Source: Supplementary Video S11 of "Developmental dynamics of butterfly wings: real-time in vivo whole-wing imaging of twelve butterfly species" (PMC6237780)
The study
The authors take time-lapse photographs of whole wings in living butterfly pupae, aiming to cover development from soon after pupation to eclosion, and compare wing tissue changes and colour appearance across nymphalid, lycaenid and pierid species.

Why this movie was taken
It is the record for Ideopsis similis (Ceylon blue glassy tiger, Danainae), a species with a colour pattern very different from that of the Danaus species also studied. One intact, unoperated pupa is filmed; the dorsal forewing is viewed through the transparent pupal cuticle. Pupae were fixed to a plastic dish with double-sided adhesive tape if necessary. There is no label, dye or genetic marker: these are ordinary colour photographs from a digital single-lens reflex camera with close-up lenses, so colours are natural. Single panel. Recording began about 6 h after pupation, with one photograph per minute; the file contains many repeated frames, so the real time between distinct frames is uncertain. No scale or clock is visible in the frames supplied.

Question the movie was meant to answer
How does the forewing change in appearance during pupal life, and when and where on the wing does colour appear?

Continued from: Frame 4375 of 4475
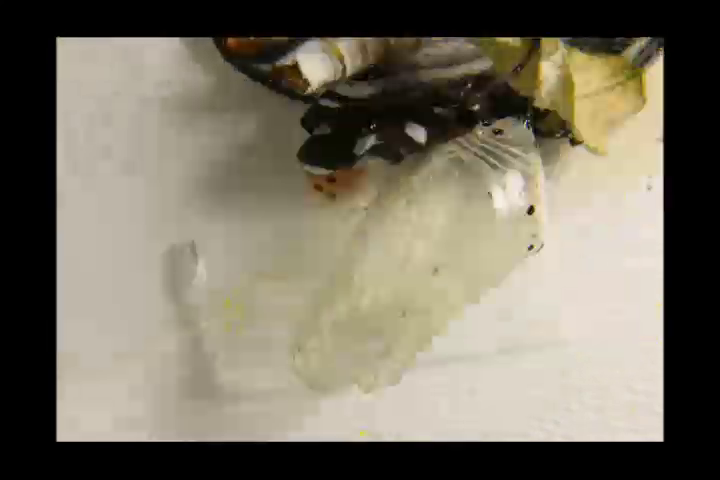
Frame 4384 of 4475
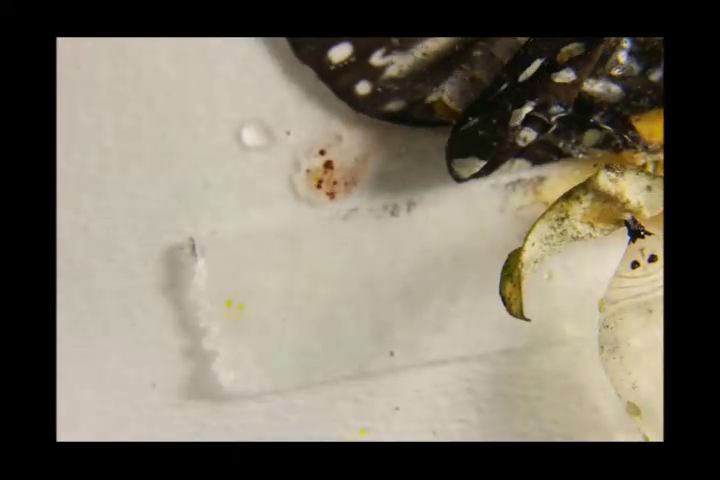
The adult has dragged its empty shell further across the mount, and has probably discharged its pupal waste. The shell and leaf shift together early in the interval, then hold still. The shell stays nearly colourless and keeps its black abdominal spots, so only dead cuticle is being moved, most likely by the climbing adult, though someone handling the setup could also have moved it.

The rusty patch stays behind as a reddish droplet with dark clots, so it is almost certainly meconium, with a clear droplet near it. In other butterflies this is gut waste stored during pupal life, reddened by ommochrome-derived pigments. Yellow fluid, frothy in places, also wets the adhesive strip and leaf along the adult's edge. It may be more waste, leftover fluid from the pupal case or haemolymph; colour alone cannot decide.

Two wings can be told apart. A broad one shows a smooth margin and crisp white spots on black, as expected of an expanded wing carrying the pattern laid down in the pupa. The other is pleated, with its white patches puckered, and lies in the yellow fluid against the strip, so it has probably not expanded freely.

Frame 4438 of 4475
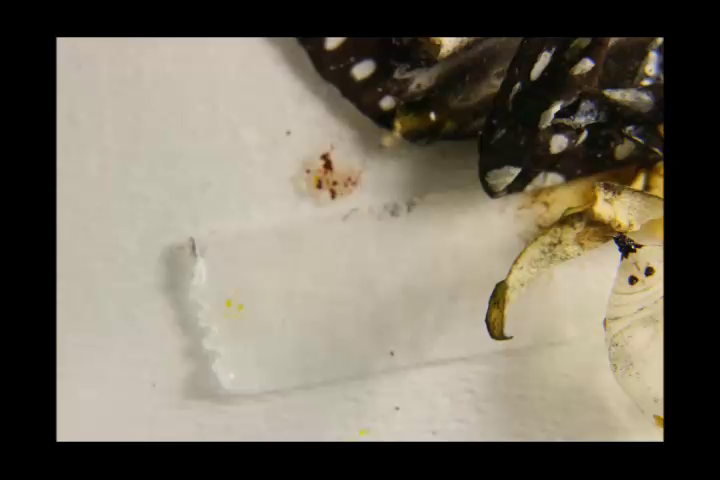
The adult rests for most of the interval, then shifts near the end, and a fluid-filled spot develops at its wing margin. A dark, glistening bead appears in the broad wing's edge, then turns yellow-green and widens, with a pale yellowish trace beside it. Haemolymph leaking or pooling in an unsealed wing is my best guess: the green pupa probably had blood of this colour, and newly expanded wings still hold haemolymph between their two sheets. Discharged fluid wetting the wing is also possible, since the yellow film along the pleated wing persists and deepens toward amber on the adhesive strip.

Meanwhile the clear droplet shrinks and vanishes and the meconium's wet rim contracts, leaving the dark clots, as expected when water evaporates and solid waste remains.

The pleated wing changes only a little: one whitish patch opens out early, then its other puckers persist, so expansion has probably stalled before it was complete. Late on, wings, leaf and shell all move while the meconium stays put, probably because the adult is pulling on its supports.

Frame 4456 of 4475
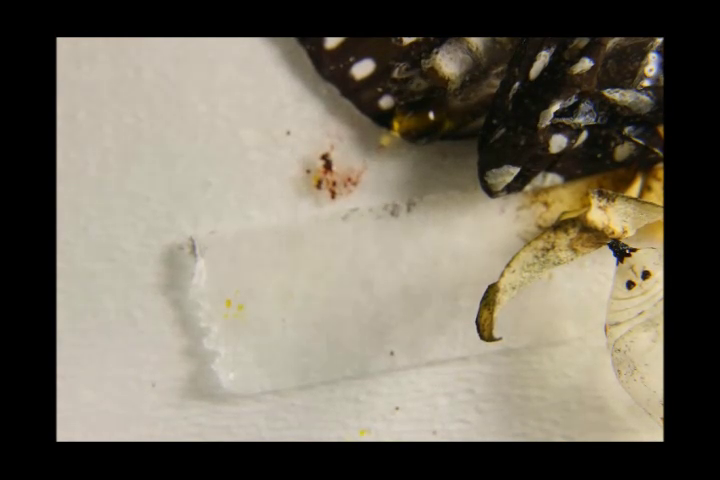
The adult mostly rests, and its wings are probably setting in an incompletely expanded state. The pleated wing keeps the same puckers around its white patches, and its outline barely moves. In the broader wing, a blurred grey streak gives way late in the interval to a crumpled pale patch while the outer margin holds still, so an inner fold has probably shifted or an overlying part moved aside. In other butterflies, wings must be flattened by haemolymph pressure before their cuticle stiffens, and folds left after that are usually permanent. Lying against the substrate instead of hanging free may have prevented full expansion here.

The fluid in the broad wing's margin spreads along the edge and turns from yellow-green to a deeper gold, with a matching bead just outside it. Leaking haemolymph remains possible, but the yellow film beside the other wing is similarly amber, so discharged waste or residual pupal fluid is a real alternative; oxidation, drying or thickness could each change the tint. The meconium's pale rim keeps shrinking as it dries. The leaf and empty shell shift slightly, probably from small pulls by the adult.

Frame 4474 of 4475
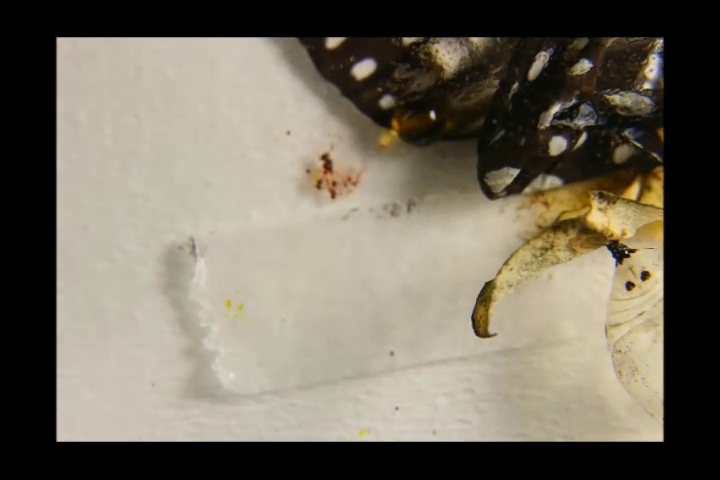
The adult stays at rest with its wings probably set as they are: the puckers in the pleated wing and the crumpled patch in the broad wing keep their shape to the end, with no sign of late flattening. That fits stiffened cuticle, though stillness alone cannot prove it.

The fluid at the broad wing's margin keeps changing, darkening steadily from gold to amber-brown within nearly the same outline, while the bead outside only deepens to a stronger gold. In other insects, haemolymph exposed at a wound clots and darkens as phenoloxidase makes quinones and melanin, helping to seal it. That would fit leaking haemolymph, but drying waste or residual pupal fluid could also concentrate and brown, as could thinning over dark wing, and nothing here separates them. Its persistent glint means it is still wet or has set glossy.

The leaf tip curls slightly while the shell and wings hold almost still, so drying is a likelier cause than pulling by the adult, which I suggested for the last small shift.

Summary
A butterfly wing is a living double epithelium whose scale cells, in other species, build scales first and pigment them late. Real time between frames is uncertain, so I give file frames, starting about 6 h after pupation. Cuticular spots, probably multilayer reflectors, appeared from about frame 200, several passing through rust, and were grey by about 400. The wing stayed green through most of the file; its outer part paled slightly by 2440, and its dorsal half then dulled. Probable tarsal claws darkened by 3007, followed by legs, and by 4105 an eye and probably an antenna. Pale wing spots sharpened by 3979 as the ground browned. Black then spread from the outer wing (4132) toward the base (4150–4312), probably as ground scales made melanin while pale-patch cells did not. The cuticular spots changed colour and vanished. The abdomen silvered, probably as air replaced fluid, and swung ventrally just before emergence. The adult had eclosed by 4366, leaving a nearly colourless shell. Its probable meconium lay beside it, and its visible wings remained partly puckered.

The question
The movie answers clearly for order and place, but only partly for timing. The forewing is green without pattern until about 3007, apart from cuticular spots that are not adult pattern and a slight, regional paling and dulling. Soft pale streaks emerge by 3574 as the ground between them dulls, and pale spots in an olive-brown ground by 3979–4114. Black starts at the outer margin near the tip (4132), includes the rear corner and the far discal cell (4150), and reaches the base by 4312. Marginal spots turn white, while inner patches dim over dark tissue and whitish patches are visible after eclosion (4366). Repeated frames prevent converting this to hours, and individual scales and pigments are not resolved.

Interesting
First, the pupal spots turned rusty and then grey as they formed; late in pupal life one turned rusty again, then spots became blue and violet and disappeared before eclosion. The near mirror-image sequence suggests thin-layer reflectors that build up and later thin or dry, seen against a darkening wing. I am fairly confident of the optics, less of the cause. Spectra over time, electron microscopy, and rehydration of shed shells would test this.

Second, claws, legs and eye darkened before the wing, and the wing blackened from margin to base. Falling ecdysteroid with tissue-specific thresholds could set this order. The sequence is clear, though appendage identities are probable and the mechanism is a guess. Hormone injection and regional measurement of melanin-gene expression, such as *tyrosine hydroxylase* and *yellow*, would test it.

Third, yellow fluid lay along a pleated wing, and a yellow-green bead at the other wing's edge turned gold, then amber-brown. Leaking haemolymph undergoing phenoloxidase melanisation is plausible, and lost pressure might have hindered expansion. Waste or residual pupal fluid is just as possible, and contact with the adhesive strip could itself have hindered expansion; confidence is low. Testing the fluid for haemocytes, phenoloxidase and waste pigments, and comparing free-hanging with taped pupae, would help.

